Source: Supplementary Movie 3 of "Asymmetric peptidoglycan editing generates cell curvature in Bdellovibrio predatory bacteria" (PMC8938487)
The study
B. bacteriovorus is a small predator that invades other Gram-negative bacteria and grows in their periplasm. The authors delete bd1075, a gene predicted to encode a cell-wall-modifying enzyme, and ask what it does for predator cell shape and for individual encounters with prey.

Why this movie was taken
It is one of three example time-lapses of predators with Escherichia coli S17-1 prey: wild-type HD100 (Movie 1), the bd1075 deletion mutant (Movie 2) and the complemented mutant (Movie 3, this one), in which the HD100 bd1075 gene was put back into the mutant's genome by single crossover. Predators and prey were mixed and placed at once on a thin 0.3% Ca/HEPES agarose pad. The images are greyscale light microscopy (×100 oil objective) with no fluorescent marker; a single small field is shown. One frame per minute, 41 frames, no printed clock. Scale bar (white) 2 µm. No cells are labelled in the frames.

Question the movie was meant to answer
How does an encounter between a complemented-mutant predator and an E. coli cell proceed, and how long do its stages take?

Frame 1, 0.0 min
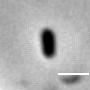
The system is a two-species encounter: an *E. coli* prey cell and the much smaller *Bdellovibrio* that can consume it from within. From other work, the predator swims by a polar flagellum, attaches to the prey by its opposite pole, opens a small port in the outer membrane and wall, and squeezes into the periplasm. There its enzymes loosen the prey's peptidoglycan, so the rod rounds into a bdelloplast, a sealed chamber in which the predator digests the cytoplasm and grows. A curved body may suit this confined, rounded space, so a wall enzyme that sets predator shape could affect entry or the fit inside. This strain carries bd1075 again, so the movie tests whether restoring the gene gives an invasion like the wild type's.

At the start, the prey is intact. The dense, smooth-sided rod, about 2 µm by 0.9 µm, still has the shape its own wall imposes, and no predator is visibly attached to it. A fainter, bent body about 1.3 µm long lies a short distance away, partly hidden by the scale bar; its size and curvature suggest a predator, though it is blurred and unlabelled. Contact and entry have therefore not visibly begun.

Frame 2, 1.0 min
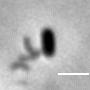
Predators have now reached the prey, and this is the searching and first-contact stage. Within one minute, a cluster of two or probably three slender, curved cells, each roughly 1.2 µm long, has appeared beside the *E. coli*, where there were none before. The bent body seen earlier has left its place and may be one of them. Such quick arrival and departure fits flagellar swimming; in liquid, *Bdellovibrio* covers tens of micrometres per second, so the approach falls between frames.

The nearest predator has one end at or almost at the prey's flank, close to a pole, with a faint grey bridge between them. This could be early, reversible attachment, in which the predator tests the surface before committing, or only a chance pass; it must stay in place to count as attachment. The prey keeps its rod shape and density, so nothing yet shows entry or wall remodelling. The clear curvature of these cells fits restored bd1075 function.

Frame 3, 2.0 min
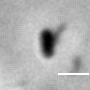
The predators are still searching, and the first contact did not hold. The whole cluster has left the prey's flank within a minute, including the cell that seemed to touch it, so that meeting was a chance pass or a reversible attachment that was released. From other work, *Bdellovibrio* often binds loosely and lets go before committing.

A predator now lies against the opposite flank of the *E. coli*, with part of its slender body along the prey's side and one end angled away into the medium. It may be the same cell or a different one, since swimmers cannot be followed across one-minute gaps. Its slanted, partly side-on pose looks more like a cell sliding along or probing the surface than one anchored firmly by its pole, but blur hides the exact contact. Another probable predator lies 1–2 µm away, unattached.

The prey remains a dense rod about 2 µm long. Its slightly wider outline beside the predator is probably overlap between the two cells, not wall loosening, so invasion has not visibly begun.

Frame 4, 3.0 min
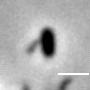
A predator now meets the *E. coli* by one end, the posture expected for polar attachment, and this is the best candidate so far for a committed contact. The predator on the other flank has gone within the minute. A slender cell, about 1.1 µm long, instead points obliquely at the middle of the flank visited at 1.0 min, its tip meeting the prey and the rest of its body free in the medium. It could be the same cell relocated or a new arrival.

From other work, adhesins and type IV pili at the non-flagellated pole probably secure this grip, but one frame cannot separate anchoring from another brief touch. Almost the whole predator is still outside, so entry has not visibly begun.

The prey keeps its 2 µm rod shape, and the vacated flank is smooth again, which supports overlap as the cause of its earlier widening. At least two more probable predators, one clearly curved, remain nearby but unattached.

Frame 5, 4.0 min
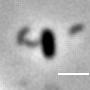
A predator has probably kept its polar grip on the *E. coli*: one end of a slender cell meets the same mid-flank site as a minute ago, the first contact to outlast one interval. Its free end has swung by roughly 40°, so it now stands almost at right angles to the prey. Pivoting about a fixed tip is what polar attachment should allow, driven by flagellar rotation or Brownian motion. A replacement cell landing at the same spot cannot be excluded. Its body now looks curved where it looked straight before, which a bent cell rolling about its long axis would explain without any change in shape.

About 1 µm of the predator remains outside, so entry has not visibly begun, and the prey is still an unrounded rod. From other work, an attached predator typically spends minutes committing and opening a port before it enters.

A second curved predator lies against the free end of the first, probably by chance, and another sits unattached beyond the prey's opposite flank.

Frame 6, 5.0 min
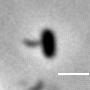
The predator has now committed to the *E. coli*, or nearly so: its tip sits at the same mid-flank site and its body holds almost the same angle and curve as a minute ago. After the swing seen before, this steadiness suggests a firmer polar grip, though an agarose pad may also restrain it. The neighbour at its free end and the cell beyond the opposite flank have both gone, while the attached cell stayed put. That contrast supports true anchoring over chance proximity, and shows that the two touching predators were separate cells.

About 1.1 µm of the predator still lies outside, so no entry can be measured. From other work, this outwardly quiet stage is when it secures the prey surface and begins making a port through the outer membrane and wall; neither can be resolved here. The prey remains an unrounded rod, without visible wall remodelling. Counting from 3.0 min, attachment has probably lasted about two minutes. Another probable predator has appeared at the field's edge, unattached to this prey.

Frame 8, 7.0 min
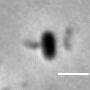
The predator keeps its polar hold on the *E. coli* and is still in the attachment stage, now probably about four minutes after first contact. Its tip stays at the same mid-flank site at 6.0 and 7.0 min with only small changes in pose, which strengthens the case for a committed grip. About 1.1 µm of its body still lies outside, so it has made no measurable inward progress. From other work, the predator may be preparing the entry port and secreting wall-modifying enzymes at this stage, but neither can be seen here. The prey is still a rod about 1.9 µm long, with no rounding; the fainter predator and softer prey edges at 7.0 min fit a slight focus drift better than lysis or entry.

The predator at the field's edge has left by 6.0 min. By 7.0 min a slender, bent body about 1.5 µm long, probably another predator, lies alongside the opposite flank, roughly 0.5 µm away and unattached, so searching continues around occupied prey.

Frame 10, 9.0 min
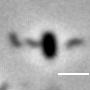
The *E. coli* is probably beginning to round while the predator keeps its polar hold, about six minutes after first contact. The prey shortens from about 1.9 µm at 7.0 min to nearly 1.8 µm at 9.0 min, and its width rises from about 0.9 to 1.0 µm. Its length was steady at 1.9–2.0 µm before. Defocus could trim the dense outline at 8.0 min, but focus is restored at 9.0 min, and blur would not also widen it this much. Tilting out of plane would shorten the rod without widening it. Early wall loosening by enzymes from the predator's tip is therefore the best reading, though the change is small and must last.

The predator's tip has held the same mid-flank site through 8.0 and 9.0 min, and its curved body runs straight into the prey's edge without a visible gap. About 1.0 µm remains outside, against 1.1 µm before. That difference is within the focus change, so entry is not yet measurable. Port-making probably continues at the tip, unresolved here.

The predator beyond the opposite flank has turned so that one end points toward the prey, still about 0.5 µm away. Another has arrived near the attached cell's free end. Neither touches the prey, so one predator alone appears committed.

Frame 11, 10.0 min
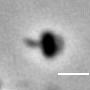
A second predator has probably reached the *E. coli* while the first keeps its polar hold. The cell that lay 0.5 µm beyond the opposite flank has gone from there, and a grey crescent about 1.2 µm long now hugs that flank. Its length, curve and density fit a predator lying side-on, perhaps probing the surface as at 2.0 min, rather than anchored by its pole. A bulge of the prey's envelope could look similar, but the simultaneous loss of the nearby predator favours a new arrival. It must persist to count as attachment.

The first predator, now probably seven minutes attached, still has about 1.0 µm outside, so it has made no clear inward progress. Its neighbour has swum off.

The prey keeps the shorter form it took by 9.0 min, about 1.7 µm long, as expected if its wall has begun to loosen. The crescent hides one flank, so its width cannot be judged here.

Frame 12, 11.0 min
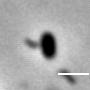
The second predator's contact was brief, while the first keeps its polar hold, now probably eight minutes after attaching. The crescent on the opposite flank has gone within the minute, leaving the *E. coli* edge smooth. This supports a visiting predator over an envelope bulge, and, as at 2.0 min, a side-on contact did not hold. A slender cell about 1.4 µm long now lies roughly 1 µm beyond one prey pole, partly under the scale bar; it may be the same predator, but a new arrival is equally possible.

The attached predator still has about 1.1 µm outside, so entry has not visibly begun. Only a paler, narrow link now joins its body to the prey. This may be its tip tilted out of focus or a looser grip, but not clear detachment.

With the visitor gone and the focus sharp, the prey is about 1.75 by 1.0 µm and has not returned to its starting 2 by 0.9 µm. The early shortening and widening therefore lasted, which favours real wall loosening over focus or overlap, although the prey is still clearly longer than wide.

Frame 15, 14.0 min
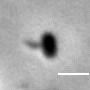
The predator is still attached and preparing to enter, now probably eleven minutes after first contact. It holds the same mid-flank site on the *E. coli* through 12.0, 13.0 and 14.0 min, with only slight changes in angle, so the paler link at 11.0 min was not the start of detachment. That narrow link persists, which suggests a pole held against the prey but seen poorly in this focal plane; whether its tip has begun to penetrate cannot be resolved.

About 1.0–1.1 µm of predator remains outside, so it has made no measurable inward progress. Local opening of the outer membrane and wall is probably in progress, though it remains invisible. The prey stays short and slightly wide, about 1.7 by 1.0 µm, in sharp frames at 12.0 and 13.0 min, so slow rounding appears to continue. Its slightly shorter, softer outline at 14.0 min accompanies a fainter predator, and part of that last step is probably defocus.

The predator beyond the prey pole has left by 12.0 min, and no second predator touches the prey in this interval.

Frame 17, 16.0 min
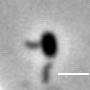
The *E. coli* is slowly rounding while the first predator is still attached outside, now probably about thirteen minutes after contact. In a sharp frame at 16.0 min the prey is about 1.65–1.7 by 1.05 µm, shorter and wider than the 1.75 by 1.0 µm rod of 11.0 min. Wall loosening has therefore probably spread beyond the predator's tip, since the whole outline changes.

The predator holds the same mid-flank site at 15.0 and 16.0 min, with its curved body nearly at right angles to the prey. About 1.0–1.1 µm remains outside, within the spread of earlier readings, so no inward movement can be claimed.

Between 15.0 and 16.0 min another curved predator, about 1.4 µm long, arrived by one prey pole. One end points toward the prey across a gap of roughly 0.3 µm, so it is approaching or passing, not attached. Its arrival shows that free predators can still reach this prey while the first cell occupies its flank.

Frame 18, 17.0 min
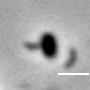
The first predator is still anchored and has not visibly begun to enter, now probably about fourteen minutes after contact. It keeps its tip at the same mid-flank site on the *E. coli*, and about 1.1 µm of its body lies outside, so the slightly lower reading at 16.0 min was not inward movement. The prey is now a short oval, about 1.65 by 1.05 µm, little changed within the minute but well short of its starting length. Its wall has therefore probably been loosened beyond the contact point while the predator's body is still outside.

The predator near the prey pole did not attach. It has gone from there, and a curved cell of similar length, about 1.4 µm, now lies beyond the opposite flank, roughly 0.7 µm from the prey. It is probably the same cell, moved about 2 µm within the minute, though a replacement is possible. Passing so close without binding, it adds to the contrast between brief visits and the first predator's lasting polar hold.

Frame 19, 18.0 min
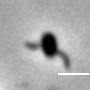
A second predator now meets the *E. coli* by one end, while the first keeps its hold on the other flank, probably fifteen minutes after contact. The curved cell that lay 0.7 µm away has gone from its place, and a strongly curved cell of the same length, about 1.4 µm, runs without a visible gap into the prey's opposite flank near a pole. It is probably the same cell, having turned and closed the gap within the minute.

Unlike the side-on visits at 2.0 and 10.0 min, this end-on posture fits polar attachment, but it must persist to count as committed. Its full length still lies outside, so it has not begun to enter. From other work, even when two predators attach to one prey usually only one enters (PMC3276566), so these two may compete.

The first predator still has about 1.0–1.1 µm outside. The prey, about 1.6 by 1.05 µm in sharp focus, continues its slow rounding, so the newcomer meets a wall that is probably already softened.

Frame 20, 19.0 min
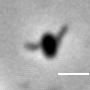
The second predator has not settled into a steady grip, while the first stays anchored, now probably sixteen minutes after contact. The second cell's free end has swung by more than 90°, from beyond one prey pole to beyond the other, and part of its body now runs alongside the *E. coli* flank. It may have pivoted about a tip still held near the original contact, as the first predator did between 3.0 and 4.0 min, or let go and slid along the surface; overlap with the prey hides the tip. A replacement cell is also possible. Its visible length, about 1.4–1.5 µm, gives no sign of entry, and its straighter look could simply be a curved body rolled about its long axis.

The first predator barely moved, with about 1.0–1.1 µm outside, so the neighbour's motion has not dislodged it. The prey remains a short oval of about 1.6 µm, in line with its slow rounding; the second predator's overlap hides its true width.

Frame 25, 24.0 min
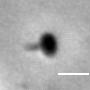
The first predator's prey goes on rounding slowly, now probably 21 minutes after attachment. The *E. coli* shortens from about 1.6 to 1.5 µm between 20.0 and 24.0 min while its middle widens only slightly, to about 1.1 µm. Softer focus at 23.0 and 24.0 min probably exaggerates the last part of the shortening, but the trend follows the one seen since 9.0 min, as expected if secreted enzymes keep cutting peptidoglycan crosslinks. One pole also looks paler at 24.0 min, which fits defocus or tilt better than a change in contents.

The predator's exposed length reads about 1.0 µm to 22.0 min and slightly less in the two softer frames, so entry is not yet measurable, although shallow penetration at the tip is possible. Its free end tilts slightly while its base stays at the same site.

The second predator had let go by 20.0 min, so its hold was temporary. A similar cell lay about 1 µm beyond a prey pole then, and had left by 21.0 min. Only the first predator remains committed.

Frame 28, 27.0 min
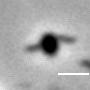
The *E. coli* is continuing to round up while the first predator is still outside, so prey wall loosening probably precedes visible entry here. In sharper focus the prey goes from about 1.55 by 1.15 µm at 25.0 min to about 1.45 by 1.2 µm at 27.0 min. Its outline is now a blunt oval, in sharp contrast to the 2 by 0.9 µm rod at the start. Tilting out of the plane could also shorten it but would not widen it, so the steady trend since 9.0 min favours remodelling. From other work, predator endopeptidases cut peptidoglycan crosslinks, and wild-type predators always round *E. coli* before passing into its periplasm (PMC3276566); enzyme passing through the contact site could act across the prey wall before the predator's body follows.

The first predator, attached for probably 24 minutes, still has about 1.0 µm outside, with only a small change in angle, so it has not measurably entered.

By 27.0 min another predator, about 1.2 µm exposed, meets the opposite flank end-on near a pole, and a third lies unattached farther off. The newcomer must persist to count as committed.

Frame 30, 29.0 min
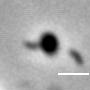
The first predator keeps its polar hold on the rounding prey but has still not visibly entered, now probably 26 minutes after attaching. Its free end swings by about 10–15° between 28.0 and 29.0 min while its tip stays at the same site, so the grip still allows pivoting. About 1.0 µm remains outside, which suggests that any penetration is still confined to the tip. The *E. coli* keeps its blunt oval form, about 1.45 by 1.2 µm. Its failure to return to a rod supports lasting wall remodelling, although rounding barely advances here.

The second predator kept end-on contact through 28.0 min, its free end tilting slightly, then released by 29.0 min. A curved cell about 1.2 µm long now lies roughly 0.75 µm from that flank; it may be the same predator or the third one, which had left view by 28.0 min. The newcomer's hold was therefore temporary, and the prey stayed rounded after it left, so rounding does not need its continued contact.

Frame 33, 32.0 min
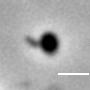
The first predator is still anchored, probably 29 minutes after contact, and has not visibly entered although its prey's wall has been remodelled. About 1.0 µm of its body remains outside at each time point, so any penetration is still limited to the tip. Its free end tilts by roughly 15–20° toward one prey pole, mostly by 32.0 min, while its tip stays at the same site. The grip therefore still acts as a pivot, and the slightly nearer free end reflects this turn, not inward travel.

The *E. coli* holds its blunt, nearly round form, about 1.4 by 1.2 µm, so rounding has almost stopped since 27.0 min. Its wall has probably lost enough crosslinks to relax, but the predator has yet to squeeze through its port, which cannot be resolved here.

The free predator near the opposite flank had left by 30.0 min. One, possibly the same cell, was at the field's edge then and gone a minute later, so the first predator holds the prey alone.

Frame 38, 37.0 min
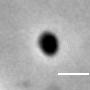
The first predator has now squeezed into the *E. coli*, after probably 30 minutes of attachment. Its exposed length falls from about 1.0 µm at 32.0 min to roughly 0.9, 0.7, 0.4 and 0.2 µm in successive minutes, and none remains outside at 37.0 min. Visible entry therefore takes about four to five minutes, far less than the preparation. This is close to the 4.4 min mean reported for wild-type predators entering another *E. coli* strain (PMC3276566). The steady loss of length from the free end, with the base still at the same site, fits passage through a narrow port; detachment would not shorten the cell.

As the predator goes in, the prey lengthens again from about 1.4 to 1.5 µm at nearly unchanged width, about 1.2 µm, and its outline area rises by roughly 10%. From 34.0 min its entry flank bulges toward one pole. A softer rim on that flank may be the predator curled in the periplasm beside the dense cytoplasm, though its outline cannot be resolved. The previously softened wall probably stretches to make room, forming a bdelloplast. Port sealing is not visible, nor is the force that draws the predator in.

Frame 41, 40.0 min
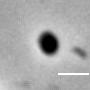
The predator now appears established inside a stable bdelloplast, the last stage this movie reaches. From 37.0 to 40.0 min no part of it reappears at the entry site, and the *E. coli* stays an oval of about 1.5 by 1.2 µm. The lengthening seen during entry therefore lasts, supporting internalisation and a wall that, though remodelled, still contains the cell. The entry-side bulge looks slightly smoother, but this is within focus variation. The prey remains dense, without visible lysis. From other work, the predator next seals its port and digests the cytoplasm over hours; neither can be seen here.

A free, curved predator about 1.3 µm long appears roughly 0.6 µm from one pole at 39.0 min. A similar cell lies about 0.9 µm from the flank opposite entry at 40.0 min, perhaps the same swimmer. Neither attaches, but earlier visitors also left, so this does not show that the bdelloplast excludes rivals.

Overall, this complemented mutant completed invasion after probably 30 minutes of attachment and about four to five of visible entry; only comparison with the other strains can show bd1075's effect.

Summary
*Bdellovibrio* invades by gripping prey with one pole, opening a port, softening the prey wall and squeezing into the periplasm; these molecular steps are known from other work. Here, predators made brief contacts with an intact *E. coli* rod, about 2 by 0.9 µm, from 1.0 to 2.0 min. One met its mid-flank end-on at 3.0 min and stayed, pivoting at times, with about 1 µm outside until 32.0 min. Meanwhile the prey shortened and widened gradually, beginning between 7.0 and 9.0 min: about 1.75 by 1.0 µm at 11.0 min, 1.6 by 1.05 µm at 18.0 min and 1.45 by 1.2 µm at 27.0 min, after which rounding almost stopped. Between 32.0 and 37.0 min the predator's exposed body shortened to nothing, while the prey lengthened again from 1.4 to 1.5 µm at about 1.2 µm width. This bdelloplast stayed stable and dense to 40.0 min. Other predators visited, but none held on lastingly.

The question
The movie answers partly. This complemented predator passed through searching, end-on attachment (from 3.0 min), a long hold during which the prey rounded, and visible entry (32.0–37.0 min). Attachment before entry lasted about 29–30 minutes and visible entry about four to five, each uncertain by about a minute. The 3.0–5.0, 9.0–29.0 and 32.0–37.0 min frames show these stages best. The start of attachment assumes that the cell was not replaced between frames. In the paper's other two example movies, the wild-type predator held for about 25 minutes and entered in about three, and the deletion mutant held for about 35 and entered in about six, so this cell lies between them. With one encounter each, that cannot show whether bd1075 restores wild-type timing; many encounters of all three strains are needed. Port opening, sealing and the predator inside are not resolved, and growth and prey lysis lie beyond the movie.

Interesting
The prey began to round some 23–25 minutes before visible entry, with about 1 µm of predator outside throughout. For wild type on another *E. coli* strain, rounding became obvious on average only 2.3 minutes before entry (PMC3276566), although slow early shortening is easily missed by eye. Wall enzymes may therefore act across the prey long before the body enters. I am fairly confident of the order, less of the cause. Fluorescent D-amino acid pre-labelling of prey walls and predators lacking the rounding endopeptidases could test it.

The prey became less round during entry, lengthening by about 0.1 µm; the wild-type example does the same. The outline area rose by about 10%, back to roughly its starting value. A curved predator lying along one flank may stretch the softened wall. The gain in volume is comparable to the predator's own within error, so no water uptake need be inferred. Three-dimensional imaging with separate periplasmic and cytoplasmic markers could test it.

At least two later predators met the prey end-on but left (18.0–19.0 and 27.0–28.0 min), while the first stayed. Both met prey already partly rounded, and rounding is thought to act as an occupancy signal against second entries (PMC4686830). Commitment may instead simply fail often. Confidence is moderate that they left, low for why. Release rates on occupied and unoccupied prey, imaged every second with labelled predators, would distinguish these.

